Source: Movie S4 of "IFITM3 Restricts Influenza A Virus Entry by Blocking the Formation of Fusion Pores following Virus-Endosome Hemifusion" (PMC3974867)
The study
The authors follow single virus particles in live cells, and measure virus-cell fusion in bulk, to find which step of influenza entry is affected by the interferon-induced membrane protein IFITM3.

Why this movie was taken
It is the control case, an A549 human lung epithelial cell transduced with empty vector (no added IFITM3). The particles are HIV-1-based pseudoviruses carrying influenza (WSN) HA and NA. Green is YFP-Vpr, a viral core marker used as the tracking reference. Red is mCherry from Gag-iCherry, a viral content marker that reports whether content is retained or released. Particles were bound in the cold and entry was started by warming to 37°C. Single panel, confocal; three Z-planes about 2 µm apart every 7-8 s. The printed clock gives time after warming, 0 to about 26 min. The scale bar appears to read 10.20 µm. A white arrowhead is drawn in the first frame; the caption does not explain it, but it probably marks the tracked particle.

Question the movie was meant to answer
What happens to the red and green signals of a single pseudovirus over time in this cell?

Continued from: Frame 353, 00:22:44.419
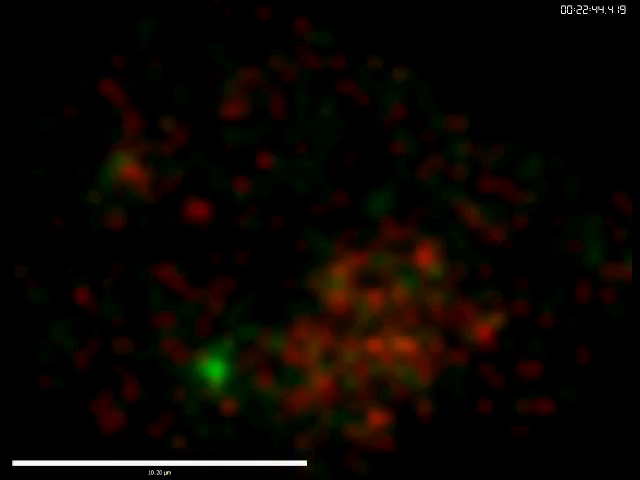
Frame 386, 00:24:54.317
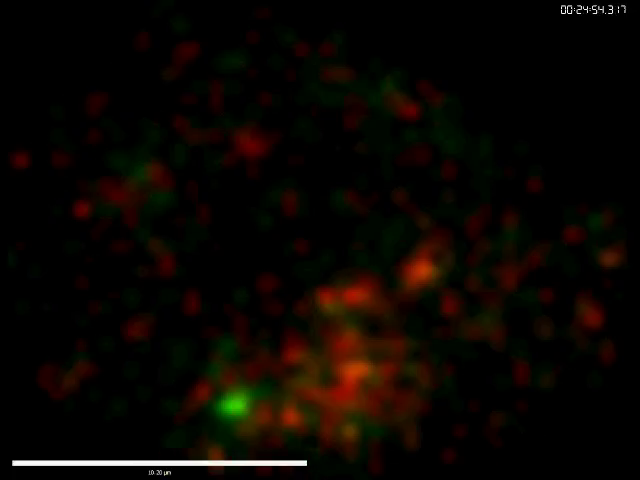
The emptied core keeps its post-fusion state through 24:54, more than nine minutes after content loss. As it enters the outlying material of the central cluster, patches with both signals touch it from 23:42 onward. At 24:13 mCherry-channel material outshines a nearly lost YFP-Vpr signal, and at 24:38 mCherry overlaps the core at about half its level before fusion. By 24:54 YFP-Vpr is compact and bright with almost no mCherry on it. Content already lost could not return, so the patches are probably neighbouring endolysosomes or background, which are denser here. The recovery of YFP-Vpr favours focus changes over bleaching or Vpr shedding for this dimming.

The core moves about 1 µm within the first 24 seconds, stalls for about a minute, backs away about 1.1 µm by 24:31, then returns. It ends about 1.4 µm from its starting point. Such reversals fit intermittent motor pulling, on the core or an attached endosome, or hindered diffusion, not one directed run toward the cluster.

A compact double-signal spot appears at the cluster's far edge at 23:42 and again at 24:22 and 24:38, and an mCherry-rich one lies near there at 24:54. Its recurrence keeps a second, unfused particle as plausible as cluster material.

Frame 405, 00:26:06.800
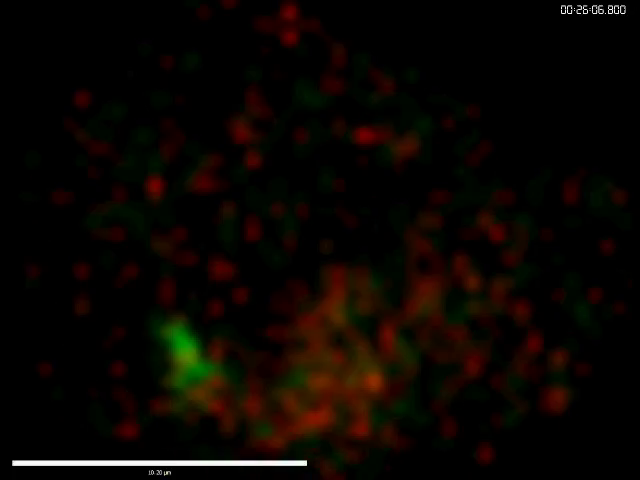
The emptied core makes a fast run at the very end of the recording, about 2.6 µm between 25:59 and 26:07, away from the central cluster, after jittering mostly within about half a micrometre for about a minute. The run leads back along the corridor the core followed since fusion, to a place it occupied several minutes earlier. YFP-Vpr becomes a streak about 2 µm long, as rapid motion while the Z-planes were recorded would produce, though a second core alongside is possible. At 0.3 µm/s or more, this shift fits motor-driven transport better than hindered diffusion, at least for this step. The core may still be attached to its endosome or have engaged motors itself, as HIV capsids can bind dynein directly in vitro (PMC12175901); neither partner is labelled.

mCherry overlaps the core between 25:10 and 25:43, even at its centre, and at 25:18 reaches a little over half its level before fusion, but is nearly absent at 25:51. Neighbouring endolysosomes probably explain this, because the core then borders the cluster, although a little retained content cannot be excluded. The post-fusion state therefore stands, nearly eleven minutes after content loss.

A compact double-labelled spot beside the cluster at 25:10 and 25:27 keeps a second, unfused particle possible.

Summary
WSN HA binds sialylated receptors on the A549 cell, which endocytoses the pseudovirus; acid in the endosome then triggers HA to fuse the membranes. A pore releases freed mCherry into the cytosol, leaving YFP-Vpr with the HIV core. From 0 to 15:18 the marked virion kept both markers and lingered near the cell edge, for the last five minutes with almost no net movement. Between 15:18 and 15:26 it lost about nine-tenths of its mCherry, at that same site and without losing YFP-Vpr. It stayed there at 15:34 and then shifted about 2.3 µm by 15:42. The emptied core remained detectable to 26:07 and became much more mobile, moving back and forth along one narrow corridor about 4.7 µm long between its old site and the central cluster. mCherry patches that touched it were probably endolysosomes or background.

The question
The movie answers this clearly for one particle. Its mCherry and YFP-Vpr stay together for about 15 minutes (0:00, 7:48, 11:50, 15:18), with only small fluctuations in their balance. mCherry then drops in one eight-second step while YFP-Vpr is unchanged (15:26), and this mostly lasts to 26:07. Such selective loss fits content release through a fusion pore; defocus should dim both markers. In the authors' companion MDCK movie the labelled particle likewise loses mCherry and keeps YFP-Vpr. The "Fusion" label records the same reading and is not independent evidence. YFP-Vpr brightens slightly after release and later settles about a third below its earlier level; pH relief and Vpr shedding, known for other pseudoviruses (PMC4625717), could explain this, but focus changes are visible too. Limits remain: the particle's identity is secure through the loss but inferred across the later jump. mCherry overlaps returned briefly, up to about half the old level, mainly beside the cluster. Uptake, pH, hemifusion and pore growth are not reported, and one event gives no fusion frequency.

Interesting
1. Content release preceded the escape from confinement by at least eight seconds. The confined compartment was therefore probably already an acidified endosome, and the jump cannot have carried the virion to the acid that triggered fusion. The order is well supported for this particle; whether fusion freed the core to move is a guess. Faster imaging with a pH sensor, Rab5/Rab7 and an endosomal membrane marker could test it.

2. Fusion happened within about 2 µm of the cell edge and apart from the central mCherry-channel cluster, but also beside a signal-poor hollow that is probably the nucleus. Sufficient acidity may arise before an endosome reaches the cluster, yet a peripheral site need not be far from the nucleus. I am fairly sure of the location, but not of either structure's identity. Endolysosomal and nuclear markers, plus a surface-quench assay to time uptake, would help.

3. The emptied core moved about four times farther per time point than the unfused virion, stayed within roughly a quarter of a micrometre of one line, and ended with a shift of about 2.6 µm in 8 seconds (25:59 to 26:07). It may ride its old endosome on one cytoskeletal track or recruit motors directly, as HIV capsids bind dynein in vitro (PMC12175901); a narrow cytoplasmic channel or a second core could look similar. Confidence is moderate for the corridor and lower for motors. Co-imaging capsid, endosomal membrane and microtubules, with dynein or kinesin inhibition, could separate these.

